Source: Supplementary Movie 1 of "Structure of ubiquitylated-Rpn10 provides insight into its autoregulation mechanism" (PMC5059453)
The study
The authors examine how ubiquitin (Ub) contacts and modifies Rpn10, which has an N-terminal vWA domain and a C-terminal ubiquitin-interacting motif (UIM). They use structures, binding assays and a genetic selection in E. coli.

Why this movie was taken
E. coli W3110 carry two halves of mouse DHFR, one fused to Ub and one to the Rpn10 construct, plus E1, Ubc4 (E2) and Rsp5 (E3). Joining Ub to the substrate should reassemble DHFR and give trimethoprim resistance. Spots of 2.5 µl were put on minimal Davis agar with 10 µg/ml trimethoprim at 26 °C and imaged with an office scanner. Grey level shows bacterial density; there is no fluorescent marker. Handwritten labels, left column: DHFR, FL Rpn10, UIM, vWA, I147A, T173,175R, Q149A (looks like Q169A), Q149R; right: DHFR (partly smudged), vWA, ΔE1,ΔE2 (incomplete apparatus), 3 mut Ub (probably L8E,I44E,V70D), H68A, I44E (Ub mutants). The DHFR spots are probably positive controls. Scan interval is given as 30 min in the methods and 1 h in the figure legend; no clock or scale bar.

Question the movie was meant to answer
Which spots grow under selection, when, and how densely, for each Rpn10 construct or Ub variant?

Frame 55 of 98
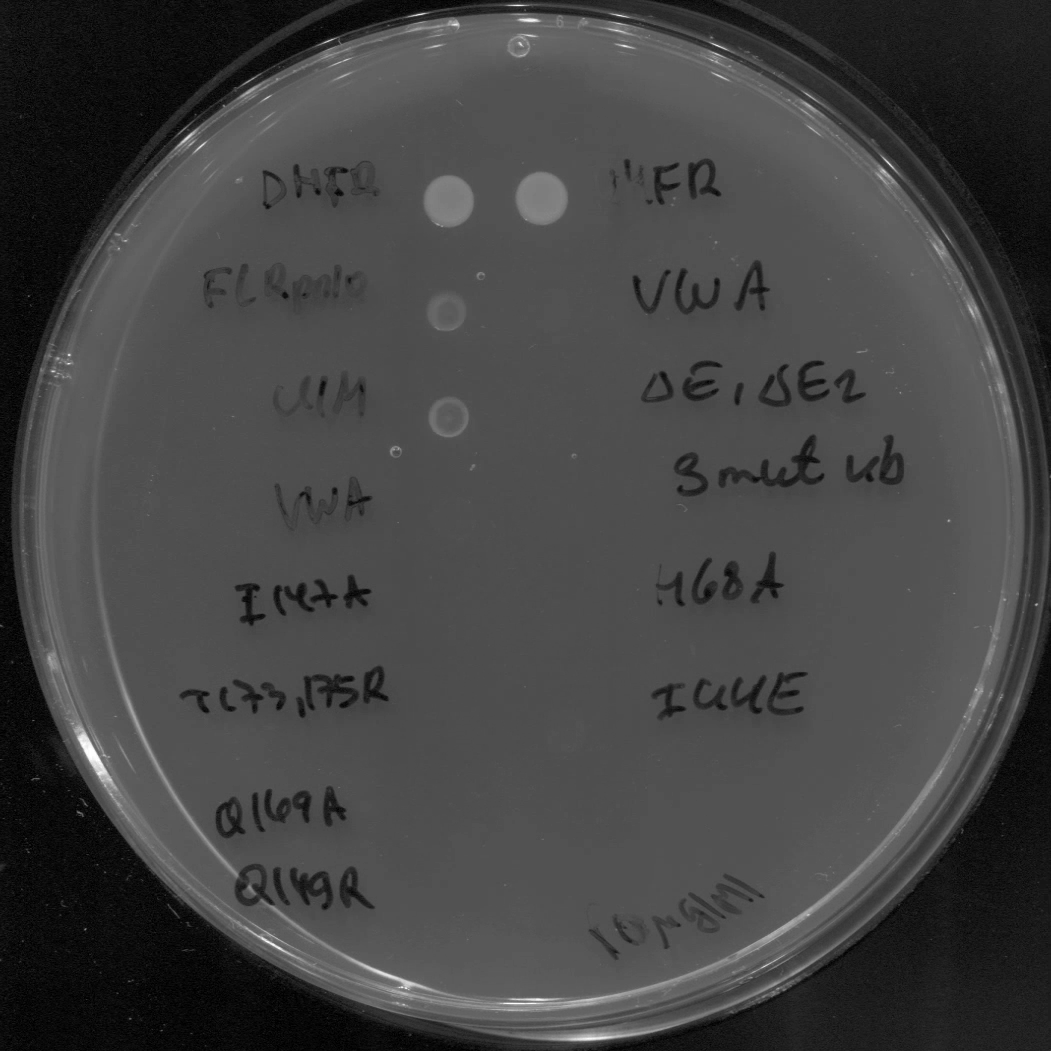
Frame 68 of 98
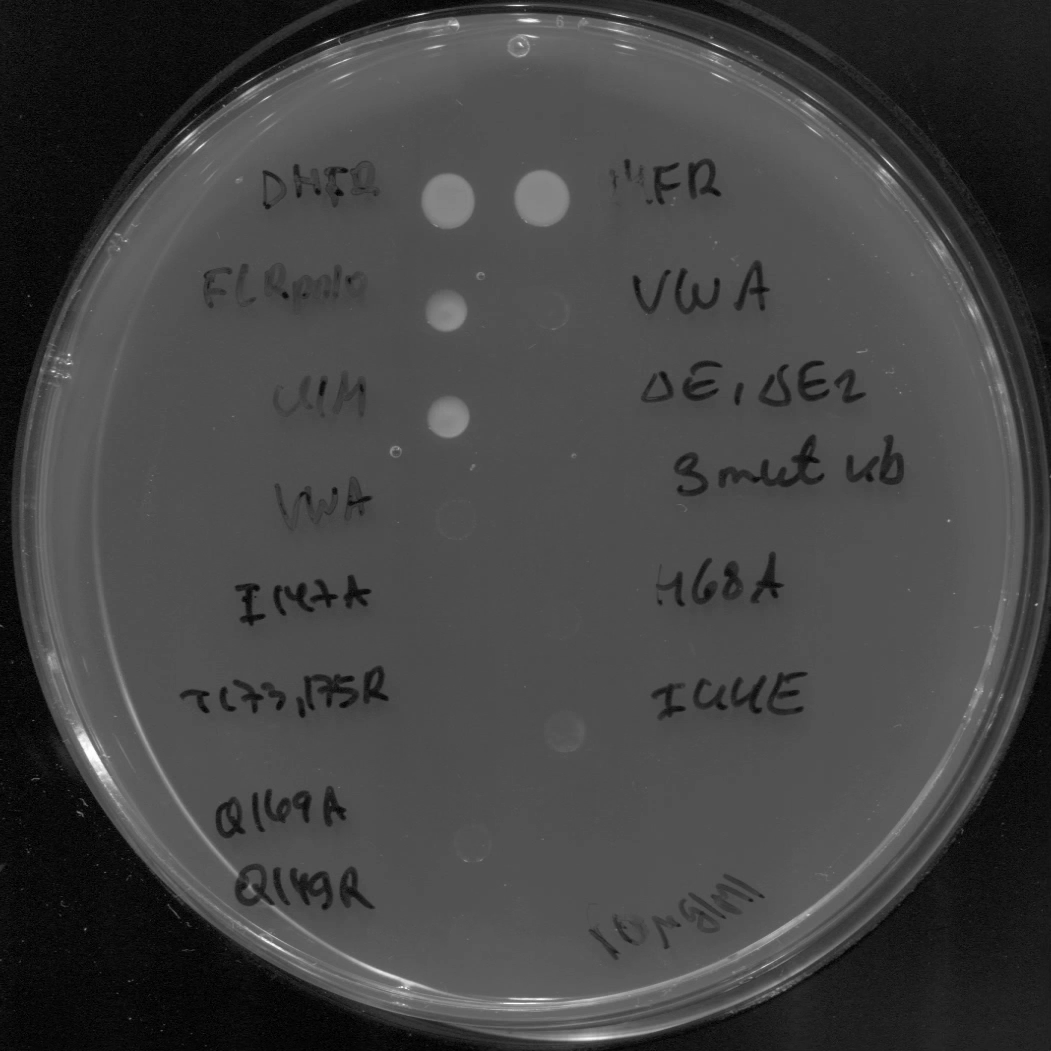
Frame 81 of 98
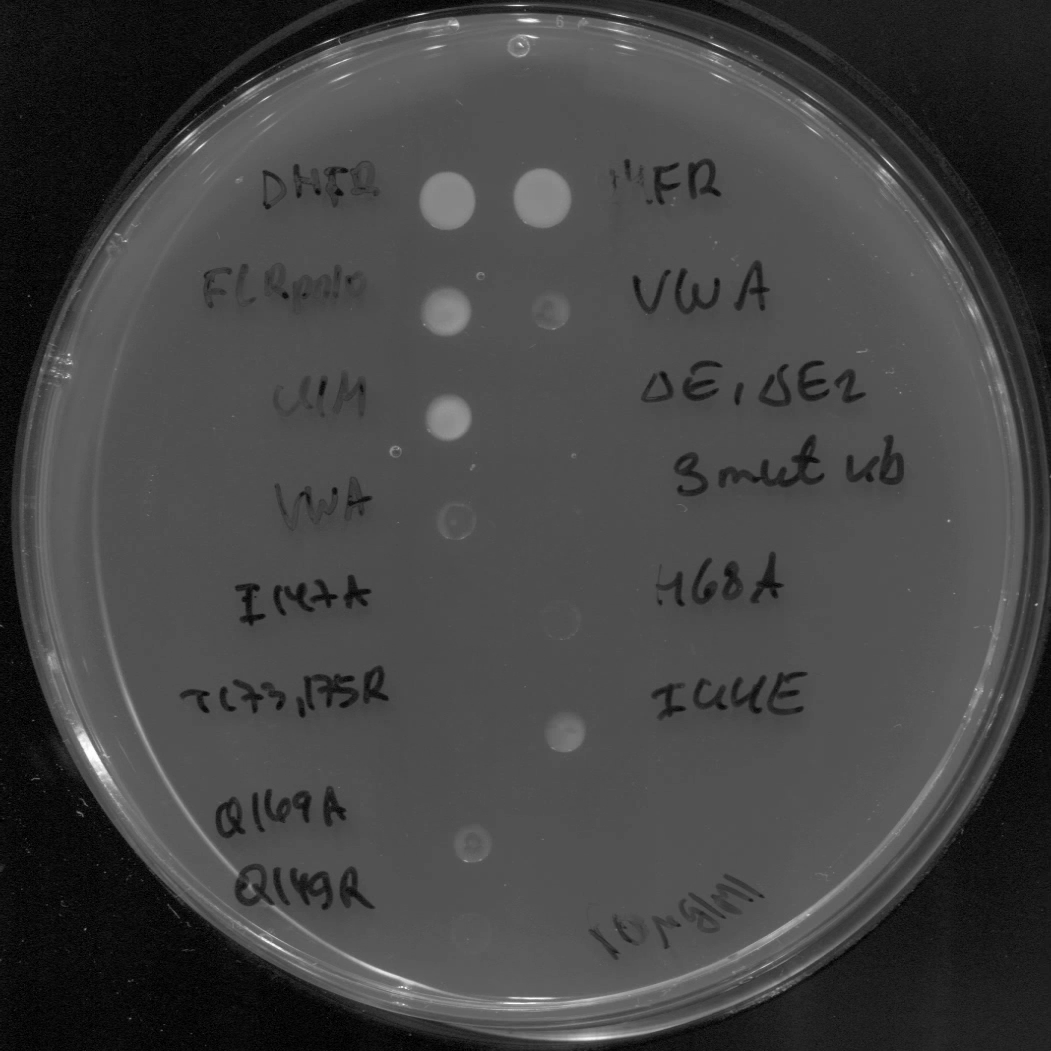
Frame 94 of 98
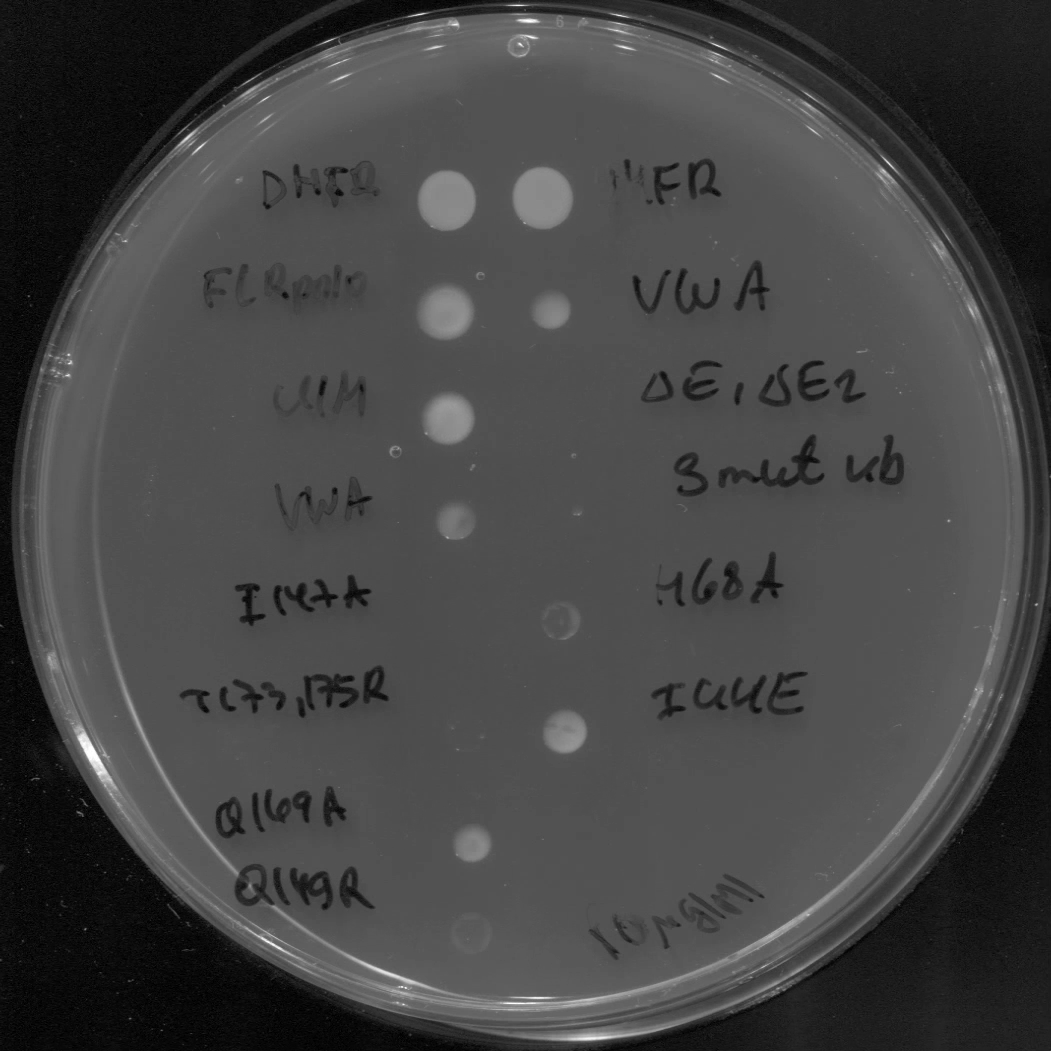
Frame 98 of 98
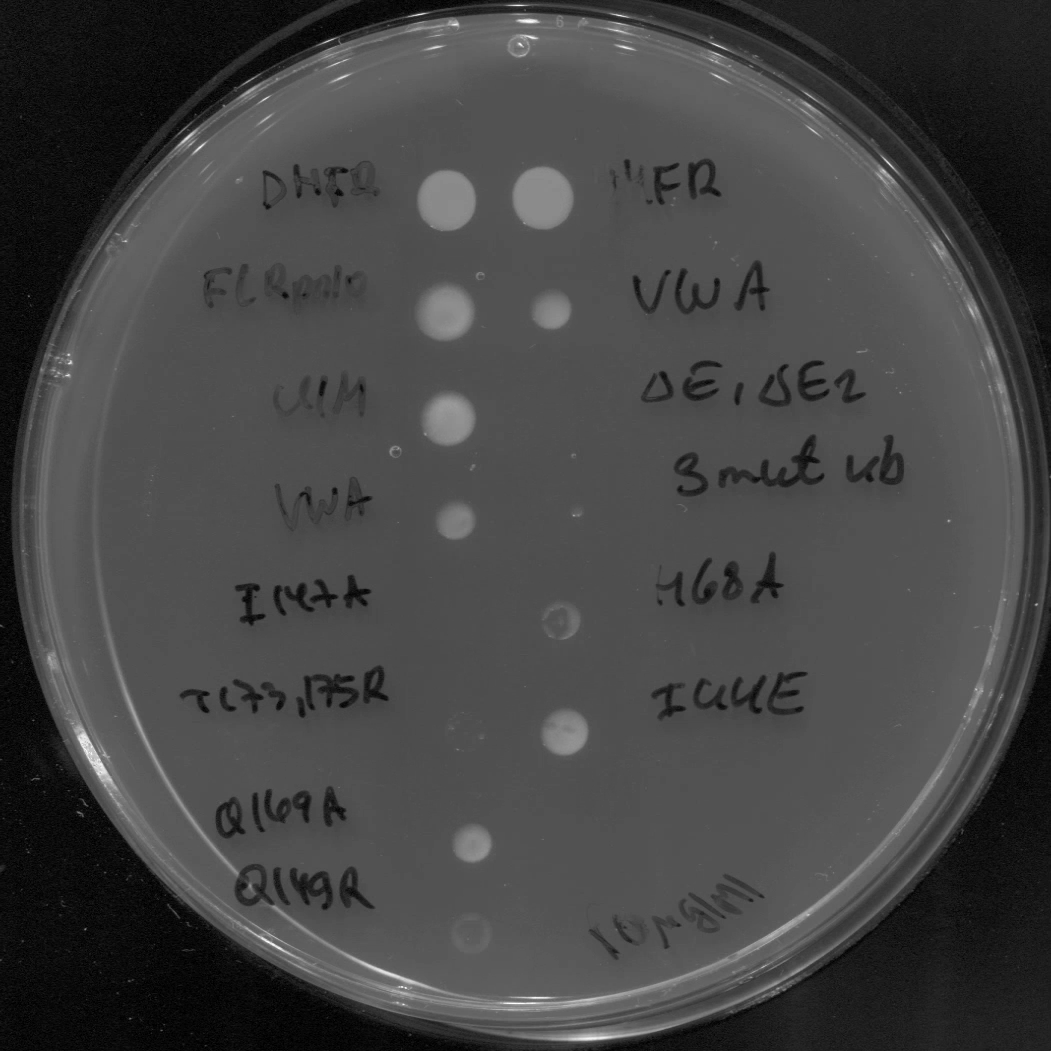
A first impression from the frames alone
Ub I44E supports earlier and denser growth than H68A and even wild-type vWA with (presumably) wild-type Ub. Seen: I44E is a faint patch by about frame 55, fills into a compact disc by about 81-86, and ends near control density. H68A is still a ring at frame 98, and both vWA spots trail I44E throughout. Known: I44 is the centre of the hydrophobic patch that most Ub-binding domains and many ligase exosites contact, so a charged residue there would be expected to impair rescue. Inference: if the Rpn10 partner is the same vWA, I44E acts like a gain of function. One possibility is that damaging the patch reduces Rsp5 processivity or non-productive Ub binding, so more of the Ub-DHFR half ends up as single, foldable conjugates. Better expression, a different Rpn10 partner, drug resistance or swapped H68A/I44E spots could also explain it; the earlier notes record that these rows are in the opposite order on the companion plate.

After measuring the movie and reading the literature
Patch-mutant ubiquitin spot outgrows both normal vWA spots
In one spot on one plate, bacteria that should need to attach ubiquitin to Rpn10 grew sooner and denser with ubiquitin mutated at its main binding patch (I44E) than at both unmutated vWA spots, but the paper's own graph shows the reverse order, so an advantage of the mutant is not established.

The bacteria on this plate survive trimethoprim only when ubiquitin is joined to Rpn10, bringing two halves of DHFR together. The first reader noticed that ubiquitin carrying I44E, a charged residue in the patch that most ubiquitin-binding domains use, grew better than H68A and even than unmutated vWA.

What cannot be tested comes first: there are no blots, sequences or second selective movie, so the cause is open. The count is one I44E spot against two vWA spots on one plate.

The observation itself is right. I44E rises above background at frame 56, the vWA spots at 62 and 72 and H68A at 74. It ends at 51 grey levels, against 35, 31 and 11, in every disc size tried. Without trimethoprim these strains grow alike. But the two vWA spots differ from each other by 5-10 frames, as much as I44E leads the better one, so an advantage over wild type is not shown.

That I44E grows at all is expected for this ligase. Rsp5 transfers ubiquitin with I44A almost normally in vitro (PMC3738095). Whether I44E is better than wild type could reflect chain length, expression, partner, neighbours or labelling, and none was tested here.

The paper partly contains the result, with the reverse order. Its text skips the single mutants, and Figure 3c plots I44E after vWA, efficiency 676 against 1,229. I digitised five of its curves by hand and compared them with the movie. With almost no time shift, the published "vWA" curve fits the I44E spot best at four of four disc sizes, and the published "I44E" curve does not fit that spot. That would suit exchanged traces or labels. However, moving vWA six frames earlier and I44E seven later makes the printed labels fit as well, no one disc size fits all curves, and at the largest disc the full-length and UIM curves are each fitted better by the other's spot. A different plate is therefore a real alternative, and Figure 3b is indeed a different plate. There I44E looks, by eye, not behind vWA. I put an exchange at about 40%. The plasmid table also differs from the plate labels (H68L, I147R), and the replicate error bars of Figure 3f are wide and leave I44E out.

The useful result is modest: I44E does not arrest growth in this movie, and its order relative to vWA differs between movie and graph. Sequencing the strains, randomised replicate spots, an I44E no-E1/E2 control and conjugate blots would settle it.

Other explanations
1. I44E truly better than wild type through lower processivity or less non-productive binding (about 12%). For: order in 1 of 1 movie. Against: reverse order in Fig. 3c; vWA spread; no conjugate data.
2. Plate label or spotting error (about 20%). For: I44E and H68A are in opposite order on the companion plate. Against: Fig. 3b layout agrees with this plate; left vWA also trails.
3. Different Rpn10 partner (about 10%). For: the partner used with Ub mutants is not stated. Against: I44E is far later than FL or UIM (half 81 against 60 and 59).
4. Fewer dense neighbours (about 15%, may overlap). For: I44E has poor growers around it, vWA spots have dense ones. Against: Q149A is also isolated but only matches vWA right; H68A is isolated and poor. Not tested directly.
5. Expression or plasmid dose (about 20%, overlaps): untested.
6. Trimethoprim-resistant cells in the inoculum (about 5%): even filling argues against one late mutant only.
7. Imaging artefact (<2%): drift, disc-size and control checks pass.
Rivals overlap and need not sum to 100%.

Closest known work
Nearest: PMC3738095 (opened). Same E3 (Rsp5) and residue: Ub I44A does not substantially affect E2-to-Rsp5 or Rsp5-to-Sna3 transfer. Differs: Ala, in vitro, other substrate, no gain over wild type in the passages read. What is left as new: growth with I44E in cells at or above the vWA level, 1 spot.
PMC5059453 (source, opened): same assay and strain; it plots I44E growth, below vWA.
PMC6723200 (opened): cites the bacterial selection; no I44 test in the passages found.
PMC11505812 (opened): bacterial ubiquitination platform; no match for DHFR or I44.
The original selection paper (Levin-Kravets 2016) was not found in the open search and not read.

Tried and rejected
Drift, duplicates and disc size: do not change the order. General fitness advantage: not seen without drug, 1 of 1 movie. Same plate for Fig. 3b and Movie 1: rejected by spot geometry (a check against 7, 18; a check returned nothing and was rerun). Firm claim that Fig. 3c traces were exchanged: weakened from my first draft, because allowing a 6-7 frame shift lets the printed labels fit, and because the closest jitter fit in a check needed an offset of 5.5 that the early part of the curve does not support. Searches for better-than-wild-type Ub I44E with Rsp5/NEDD4: none found.

